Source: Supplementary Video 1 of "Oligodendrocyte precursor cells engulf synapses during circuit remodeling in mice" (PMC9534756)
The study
The authors examine how oligodendrocyte precursor cells (OPCs, a type of glia) interact with presynaptic thalamocortical inputs in the mouse primary visual cortex.

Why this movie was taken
To follow OPCs and inputs over time in the living brain. An awake, head-fixed adult NG2-CreERT2 tdTomato mouse (2 to 6 months) was imaged by two-photon microscopy through a cranial window, 150-350 µm deep. tdTomato in OPCs is shown green; it can also label some mature oligodendrocytes and likely pericytes. AAV9-hSYN-eGFP, injected into the dorsal lateral geniculate nucleus, labels thalamocortical inputs, shown magenta. Images were cross-talk-corrected, registered and deconvolved. The movie opens with fluorescence and ends with an Imaris reconstruction: OPC surface green, inputs coloured by volume overlap with the OPC, from cyan (0) to magenta (1). Volumes were taken once per minute in a 30-min session; the printed clock (0:00:00.000 first, 0:00:24.328 last) does not fit this and may not be real time. Scale bar 20 µm.

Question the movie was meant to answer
How are thalamocortical inputs positioned relative to the OPC, and do their position, size or number change over the session?

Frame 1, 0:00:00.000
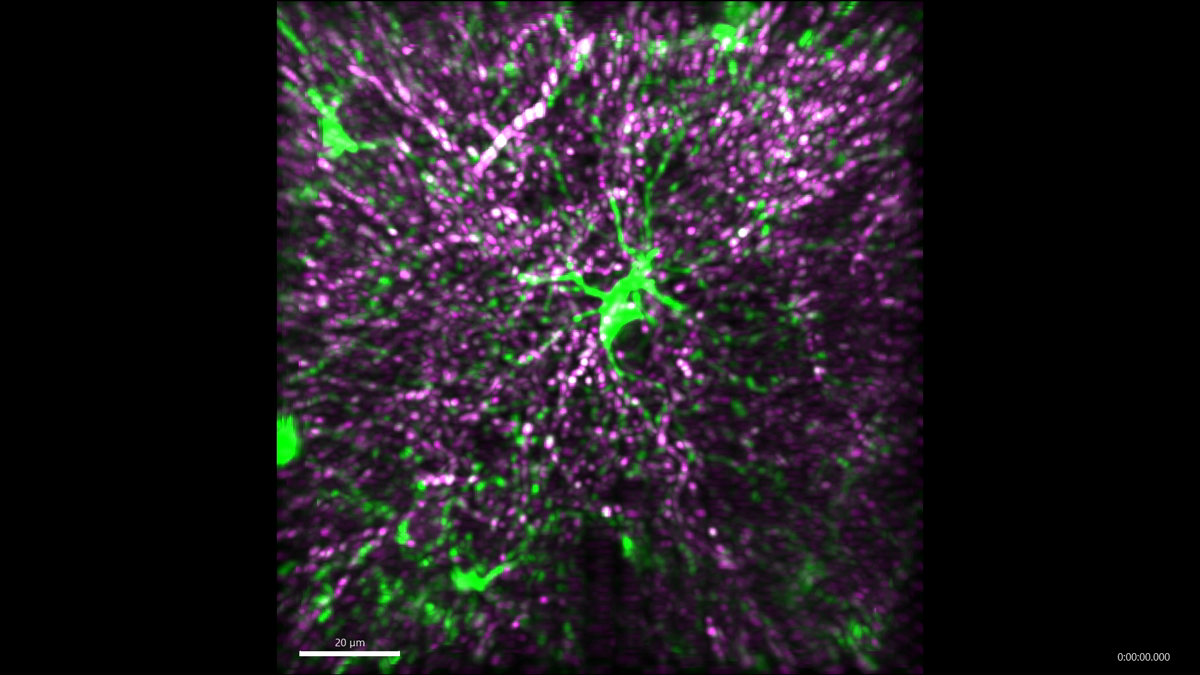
An oligodendrocyte precursor cell (OPC) sits within a dense field of thalamocortical axons in adult visual cortex. These axons carry visual signals from the lateral geniculate nucleus and release glutamate from boutons, the swellings strung along them. Cytosolic eGFP fills the axons, so the bright beads are probably boutons, though the label does not prove that each is a working synapse. OPCs are known from other work to divide, to produce myelinating oligodendrocytes, to receive synaptic input from neurons and to keep surveying their surroundings with motile processes. The experiment asks whether inputs merely lie beside this cell, contact it or enter it, and whether that changes over minutes.

At the outset the OPC looks intact and well branched. Its elongated soma, roughly 15 µm long and 7 µm wide, sends out several primary processes that thin into the surrounding axon field, a shape typical of a surveying precursor. It curves around an unlabelled rounded space, possibly a neighbouring cell body; in electron microscopy of mouse visual cortex, OPC somata often sit as satellites against neurons (PMC9889886). Other tdTomato-positive cells lie tens of micrometres away, as expected for spaced OPCs, but their identity is less certain. Inputs crowd the processes, and a few eGFP spots coincide with the soma and branches. In this view they could be inside, on the surface, or above or below the cell; the volume reconstruction should help separate these.

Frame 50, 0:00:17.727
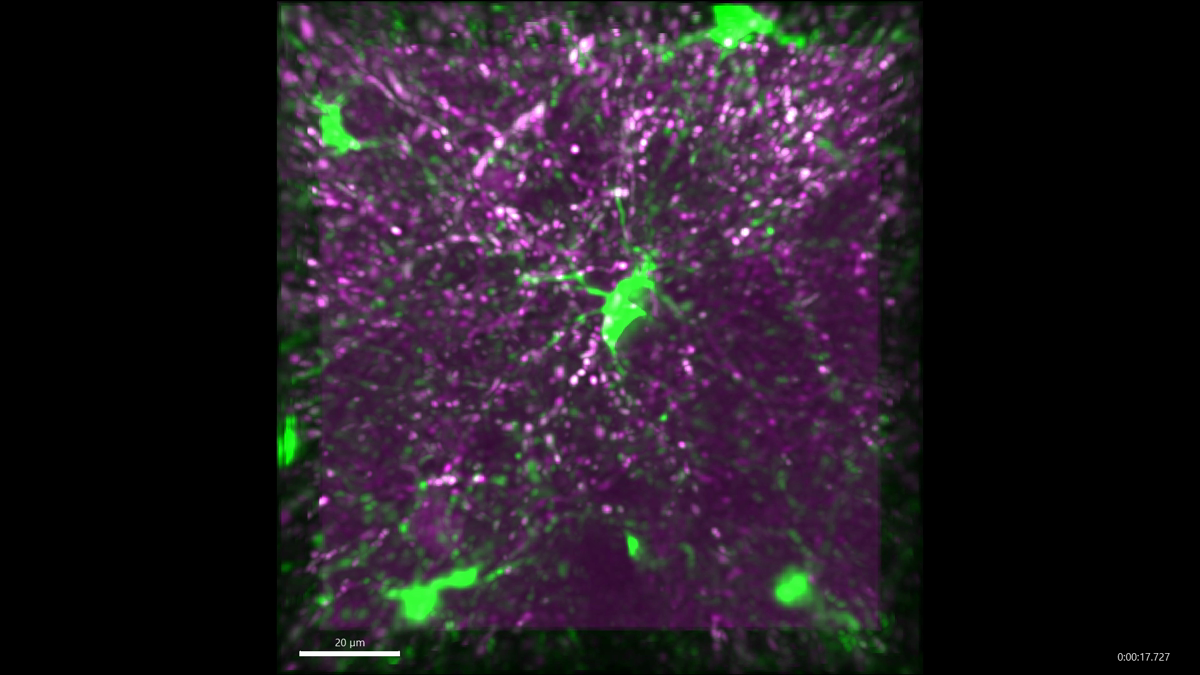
The OPC stays in place and keeps its basic architecture. Its soma remains at the same site, and the main branches toward the upper axon field and to its side can still be recognised. A short row of eGFP-filled swellings just beneath the soma persists, and about half of the bright bouton-sized spots across the field can still be matched in place, five times more than by chance. That fits other work in motor cortex, where the total number of imaged boutons stayed stable over days (PMC7304593). A new volume appears about once per printed second, so each second probably stands for one minute.

The OPC's thinner branches look sparser, but this is not good evidence of retraction. Fine tdTomato-positive processes dim by about a third across the whole field, which suggests a fading label, such as bleaching, in every cell. Around 0:00:08 neighbouring cells below become fuller and the OPC soma fills over its hollow for a single volume, then both reverse; separate cells changing together probably reflect a shift in sampled depth as the awake brain moves. At the end the raised eGFP background hides inputs, so their apparent loss is not removal. Pale eGFP patches still overlap the soma, but whether those inputs are inside it remains unresolved.

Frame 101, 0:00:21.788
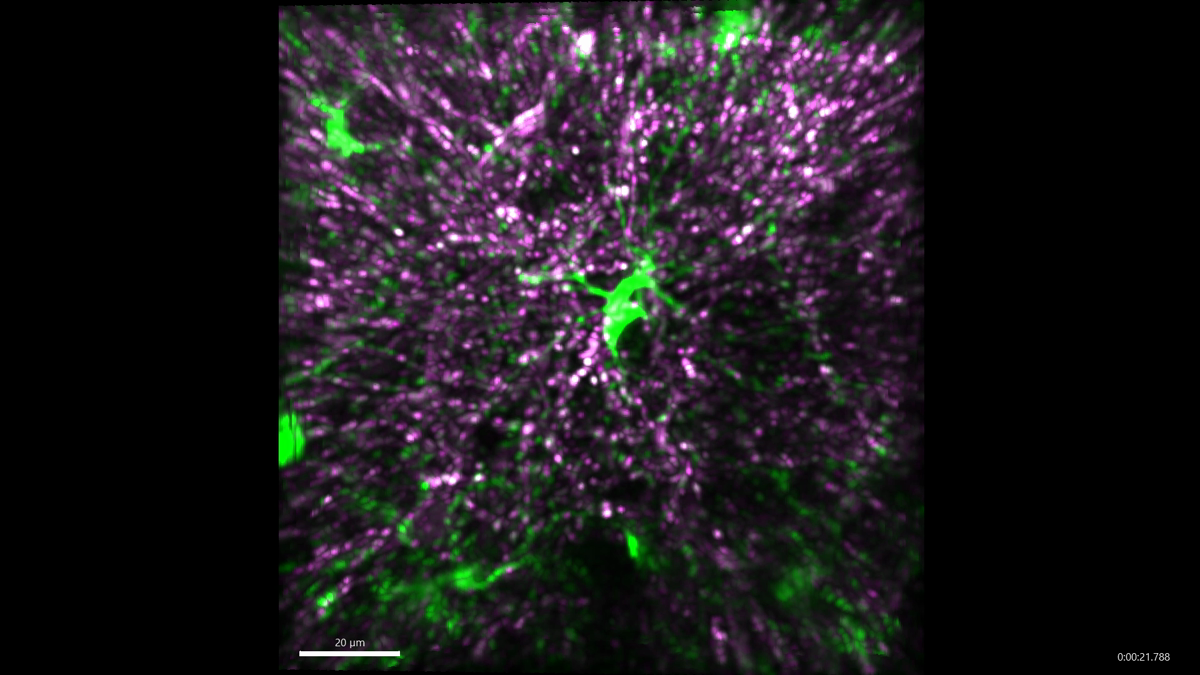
The thalamocortical axons were still there: the dense field of eGFP-filled swellings is visible again once the raised eGFP background clears. This supports the earlier reading that the sparse view did not show inputs being lost. The row beneath the OPC soma keeps its place, and a wavy axon below the cell can be followed repeatedly, so at least these inputs look stable.

At about 0:00:19 the OPC soma abruptly fills across its unlabelled hollow, a neighbouring tdTomato-positive cell rounds up to nearly three times its visible area, and tdTomato profiles appear around a dark gap farther below, possibly a vessel with pericytes. Within about two volumes all of this reverses. Cells this far apart do not swell and shrink in step, so a shift in sampled depth is the likely cause. The OPC otherwise holds its soma position and main branches, with no clear division.

The printed clock reaches about 0:00:29, one step per volume, so the thirty-minute session has probably been shown in full; it then runs backward and the same volumes return in reverse order. Fine tdTomato processes had dimmed throughout the field by that turn, to roughly half their starting signal, again favouring a fading label over retraction. Pale eGFP spots still overlap the soma, but this view cannot show whether they are inside it.

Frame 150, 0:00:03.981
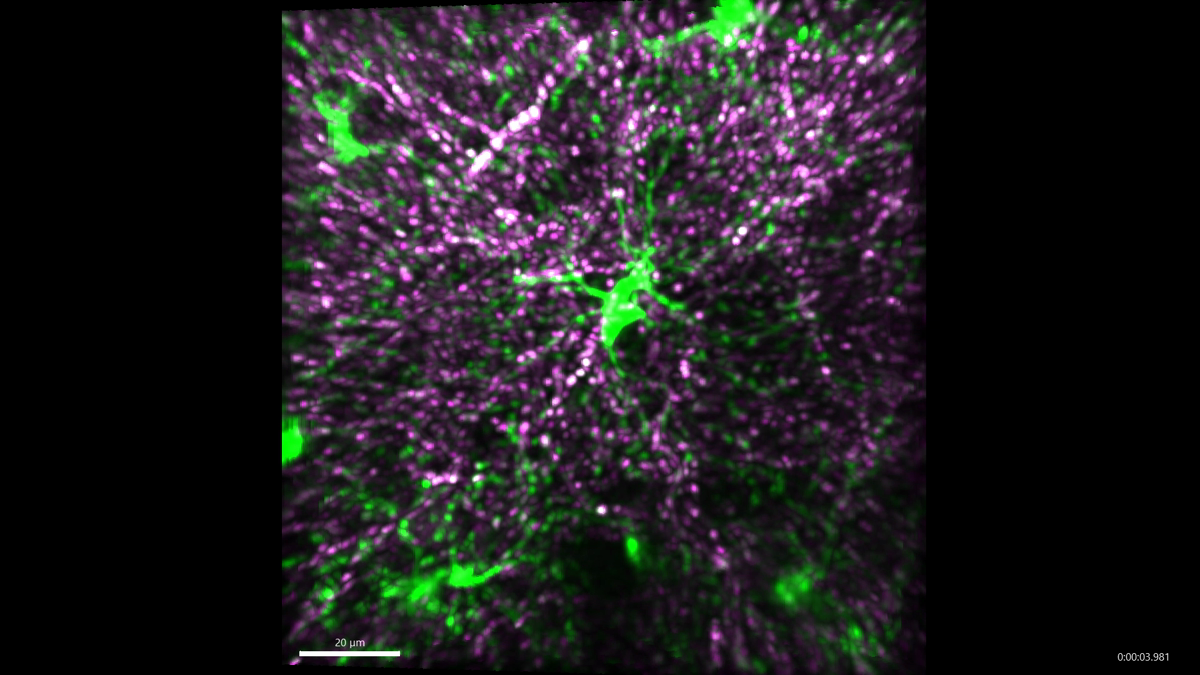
The OPC and its surrounding thalamocortical axons keep the same arrangement, with no clear process growth, retraction or cell division. The soma and its branches toward the side and upper axon field stay anchored, and part of the eGFP-filled row beneath the soma can still be followed.

The clock runs steadily backward and each volume matches its counterpart from the first pass, so this is the session replayed in reverse. The OPC's thin upper branches grow more continuous and its short side branch fuller, while fine tdTomato processes elsewhere in the field brighten with them. In true time this is the gradual fading already seen, run backward. Because all labelled cells share it, it probably reports loss of tdTomato signal, with small depth shifts added, and not regrowth or withdrawal by this OPC.

Persistence of the main structures argues against large-scale remodelling over the session, though small bouton changes could be missed and the finest branches become hard to judge late in the session. The pale eGFP spots on the soma still cannot be assigned to its inside or surface.

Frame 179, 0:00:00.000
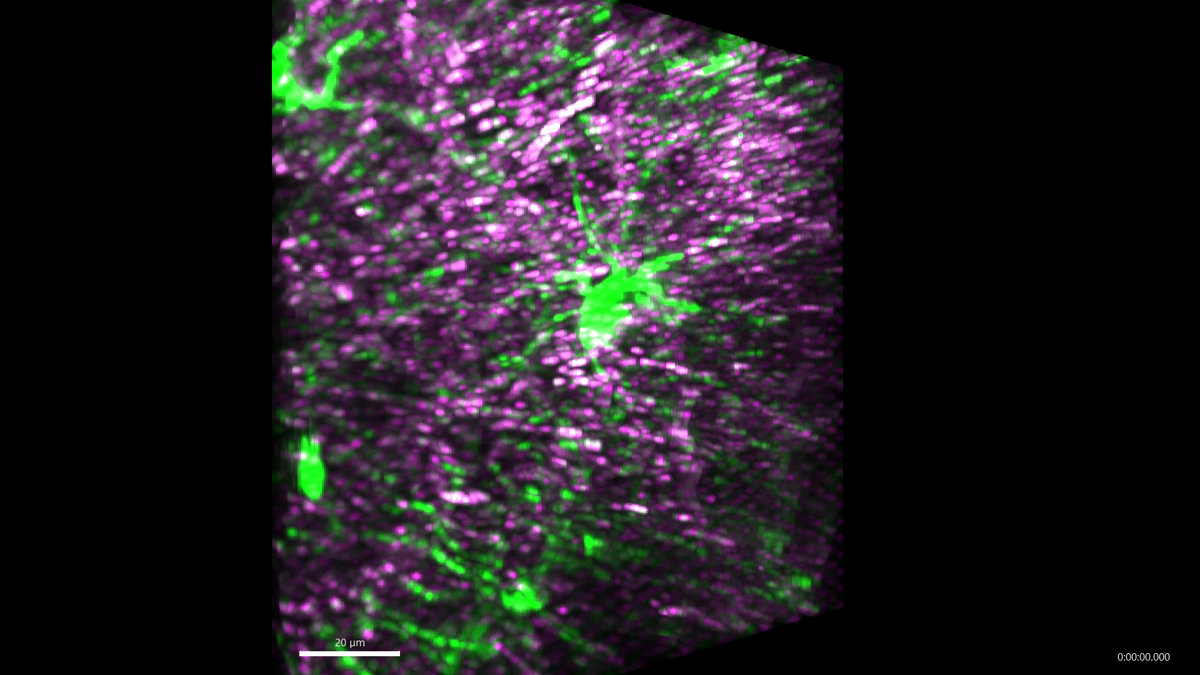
The OPC and its inputs do not remodel here. Once the clock has run back to zero, the same first volume is turned to an oblique view, so the soma's rounder outline and the stretched boutons are not swelling: depth is now partly in view, where two-photon blur is greatest.

The tilt shows that the OPC extends through depth as well as sideways. Stout processes beside the soma that had looked short now look longer, and a thin upper branch stands clear, as expected of a surveying cell that samples the neuropil in all directions. Thalamocortical axons surround it at this angle too. The bead row stays near the lower pole of the soma, so those inputs probably lie close to it in depth. The unlabelled hollow, possibly a neighbouring cell, becomes hidden.

Pale eGFP signal still overlaps the lower soma after the tilt. That fits inputs within or against the cell, but other axons now line up there too, so internalisation remains unproven.

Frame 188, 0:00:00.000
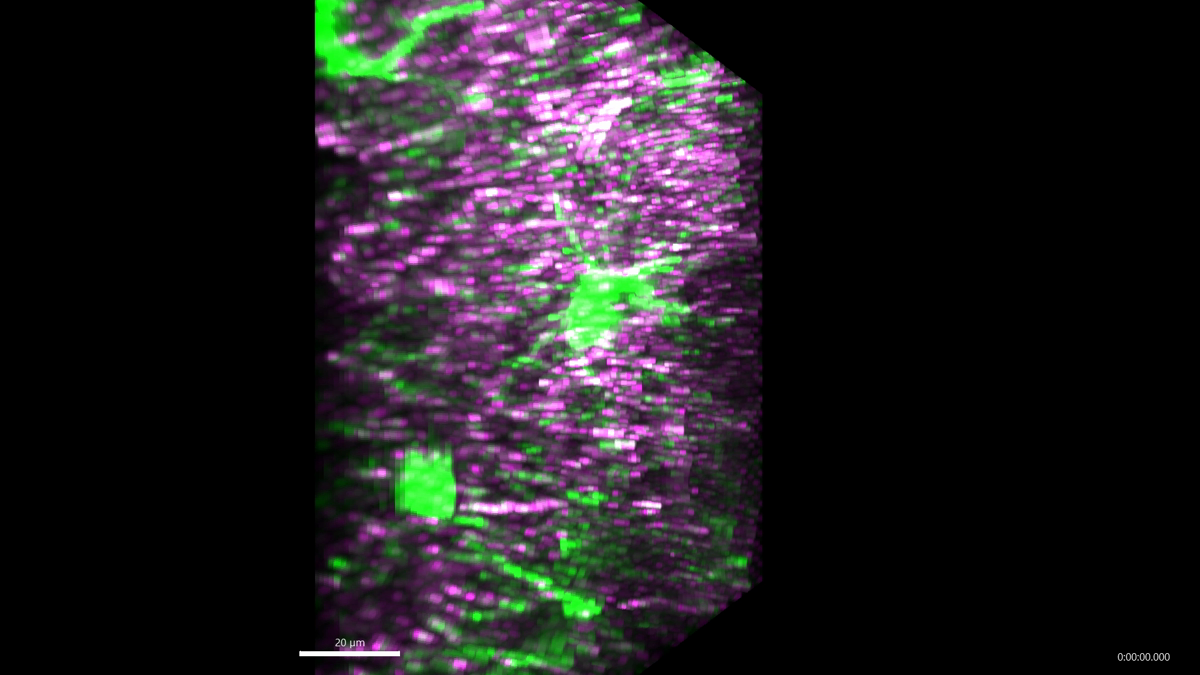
The OPC and its thalamocortical inputs show no biological change here: the clock stays at zero and the same volume turns further toward a side view. What the turn adds is depth. A neighbouring tdTomato-positive cell broadens from a sliver to a block and shifts toward the OPC, so the two lie at different depths; its straight-cut sides suggest that the volume's boundary truncates it, leaving its identity open. An eGFP-filled axon beside it lengthens into a beaded strand, probably because part of its course runs through depth, though axial blur also stretches boutons.

The OPC's branches now overlap in projection, so their shorter look is not retraction. Axons still surround the soma, but the bead row no longer separates cleanly from others near its lower pole, leaving its distance in depth uncertain. Pale eGFP signal stays with that pole as the view turns, which favours inputs on or within the cell over distant ones merely lining up, without telling surface from interior.

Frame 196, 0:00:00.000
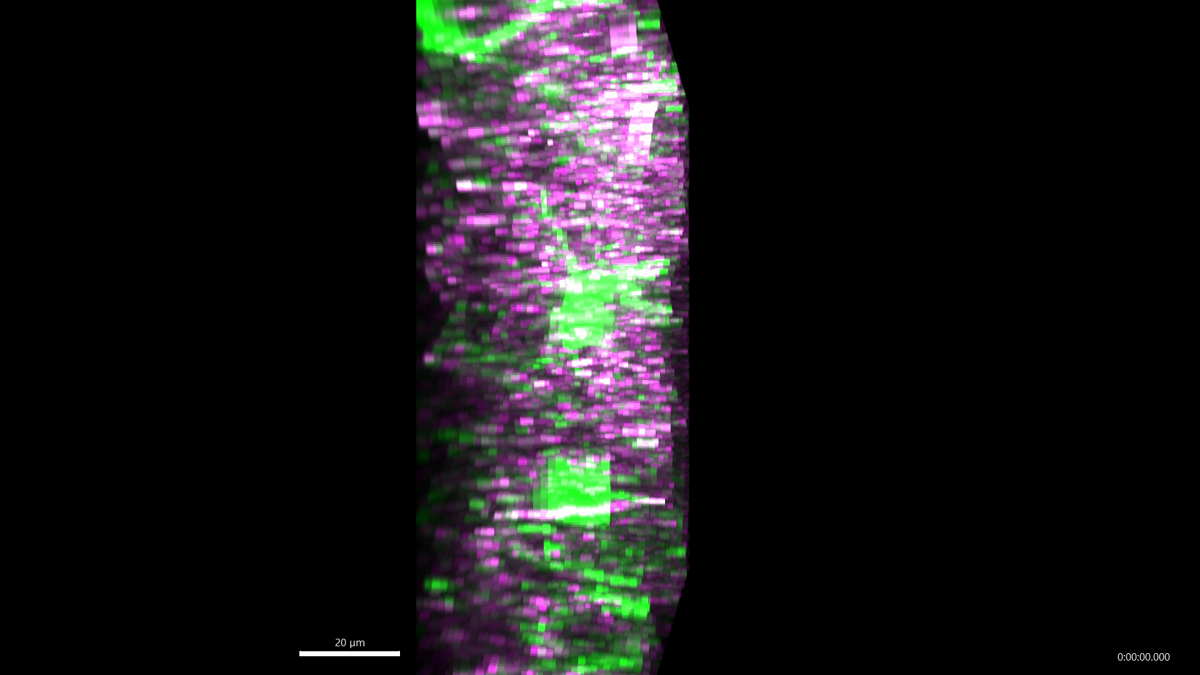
The OPC and its thalamocortical inputs remain unchanged biologically: the clock still reads zero, and the same volume has turned nearly side-on. Depth now runs across the view, and eGFP-filled axons lie on both sides of the soma along it, so the OPC is embedded in the input field rather than resting at its edge. Its blockier soma and bundled branches reflect coarse depth sampling and overlap, not rounding up or retraction.

The neighbouring tdTomato-positive cell offers a useful caution. The beaded axon that lay beside it in the previous view now crosses its lower part, so the two are largely separate in space, yet here the axon could pass for one inside the cell. Pale eGFP spots likewise now spread across much of the OPC soma, probably because more axons line up with it. This weakens my earlier view that signal staying at the lower pole favours contact or internalisation; measuring overlap in three dimensions is needed.

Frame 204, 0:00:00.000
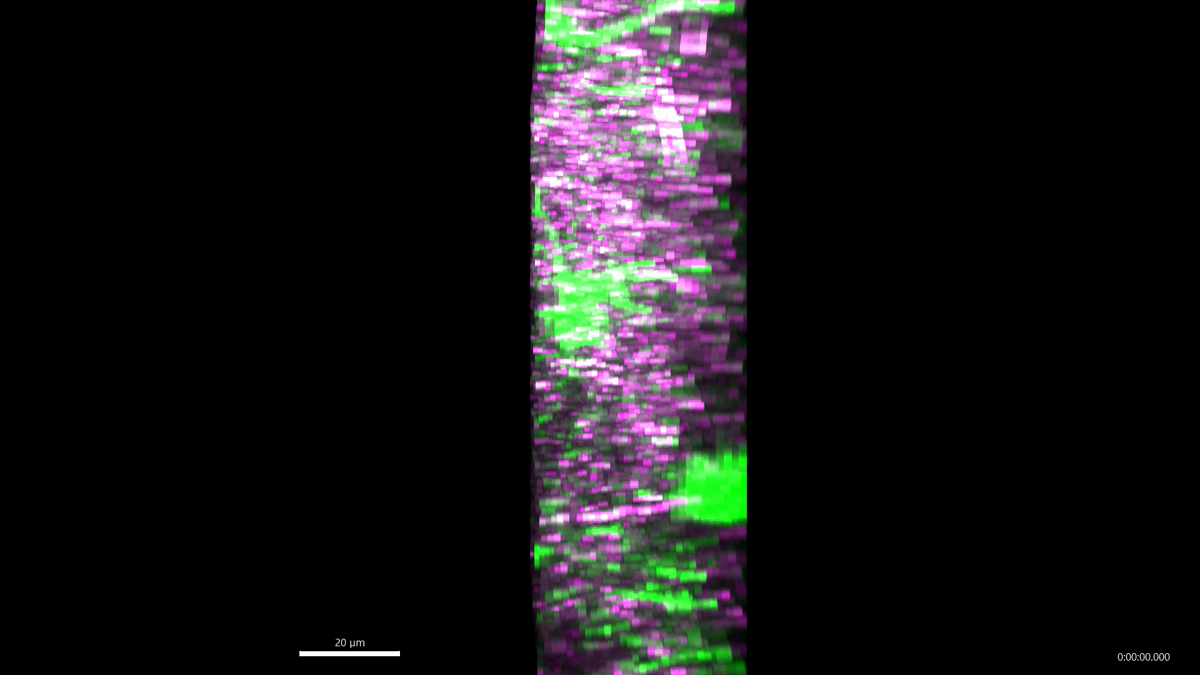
The OPC and its thalamocortical inputs still show no biological change; the clock stays at zero and the same volume turns through its side-on view and out the other side. Near side-on, the OPC soma lies within the sampled depth with eGFP-filled axons on both sides, supporting the view that it is embedded in the input field. The neighbouring tdTomato-positive cell ends flatly at the volume's boundary, so only part of it was captured and its identity stays open.

The beaded axon that crossed this neighbour now lies mostly beside it, overlapping only at one end, which confirms that most of their earlier overlap came from alignment. On the OPC, by contrast, pale eGFP patches remain across the soma through the turn. Inputs against or within it are possible, but axons are so dense that different ones may line up at each angle. Its side branches separate more clearly from the soma, while the thin upper branch is foreshortened, not retracted.

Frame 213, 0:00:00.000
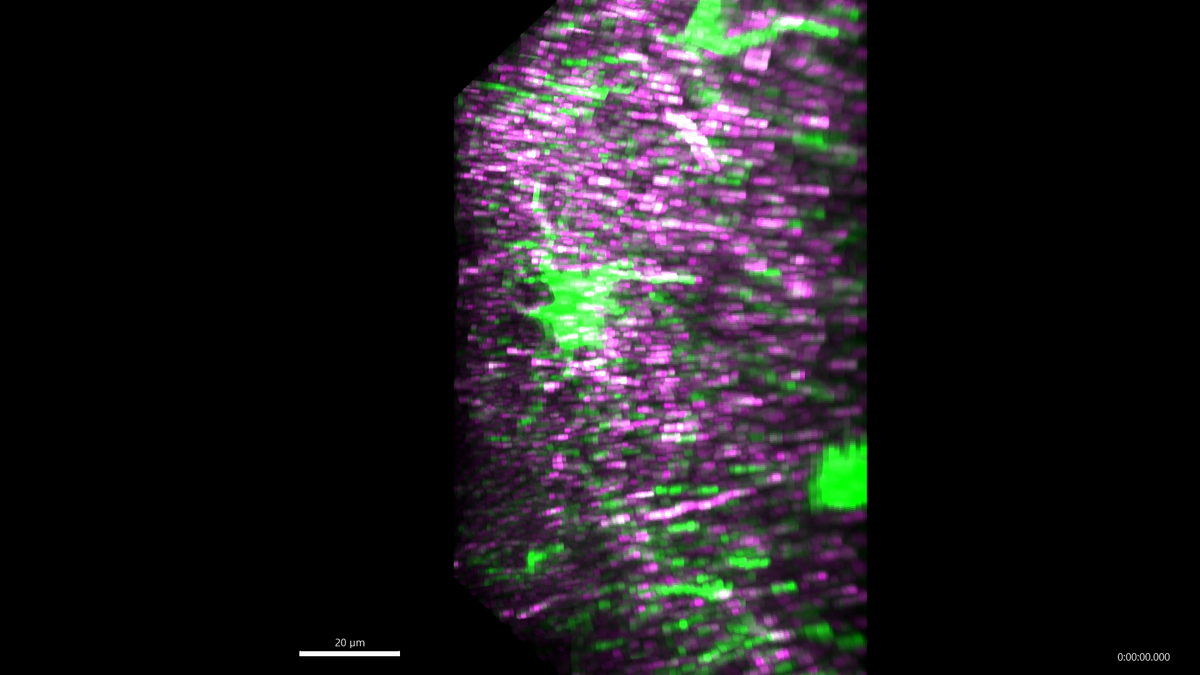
The OPC and its thalamocortical inputs still show no biological change: the clock stays at zero and the same volume opens from side-on to an oblique view. The OPC's pointed branch bases separate again, its thin upper branch can be followed, and one process extends through depth among the axons. The small axon-poor hollow reappears against the soma, cupped by these branches, so it is a real space in the tissue, probably occupied by an unlabelled neighbouring cell.

The beaded axon has now moved fully clear of the tdTomato-positive neighbour, so it runs past that cell rather than into it. That neighbour's body looks nearly free of pale eGFP signal, whereas the OPC's soma still carries several patches. This favours some inputs lying on or within the OPC, but only weakly: the neighbour is brighter, is cut off by the volume's boundary and sits among sparser axons, while depth blur smears boutons near the OPC.

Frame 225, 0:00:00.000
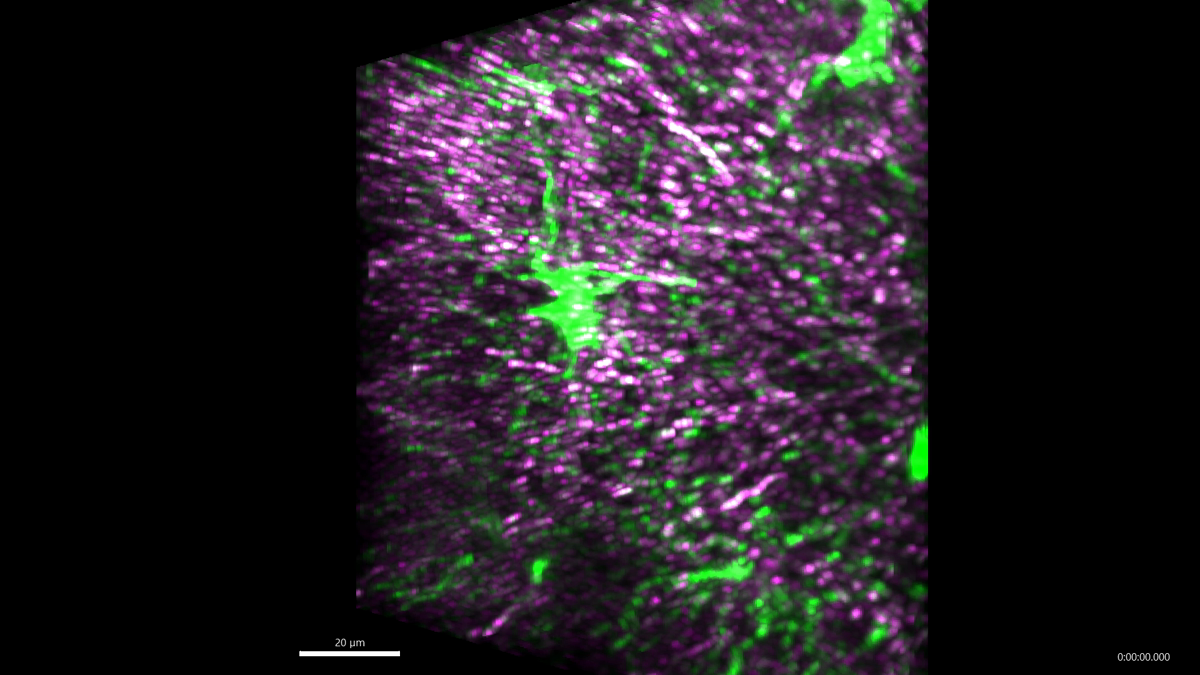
The OPC and its thalamocortical inputs still show no biological change: the clock stays at zero and the same volume turns on toward its opposite face, so the cell is now seen from behind. As depth leaves the view, the eGFP-filled streaks begin to resolve into compact, separate boutons, which confirms that much of their stretched look was axial blur rather than swelling. The edge neighbour narrows to a sliver again for the same geometric reason.

The OPC regains its stellate outline, with a long, thin upper branch, a side branch that keeps roughly its length through this turn, and a fine process now visible descending from the lower pole. These processes run in several directions among the boutons, giving one cell many places to meet inputs. A bead row and a cluster of boutons flank the descending process.

Pale eGFP patches have thinned over the upper soma but persist toward its lower part. Much of the earlier spread was therefore probably overlap in projection; the remaining patches are the better candidates for contact or internalisation, still unproven here.

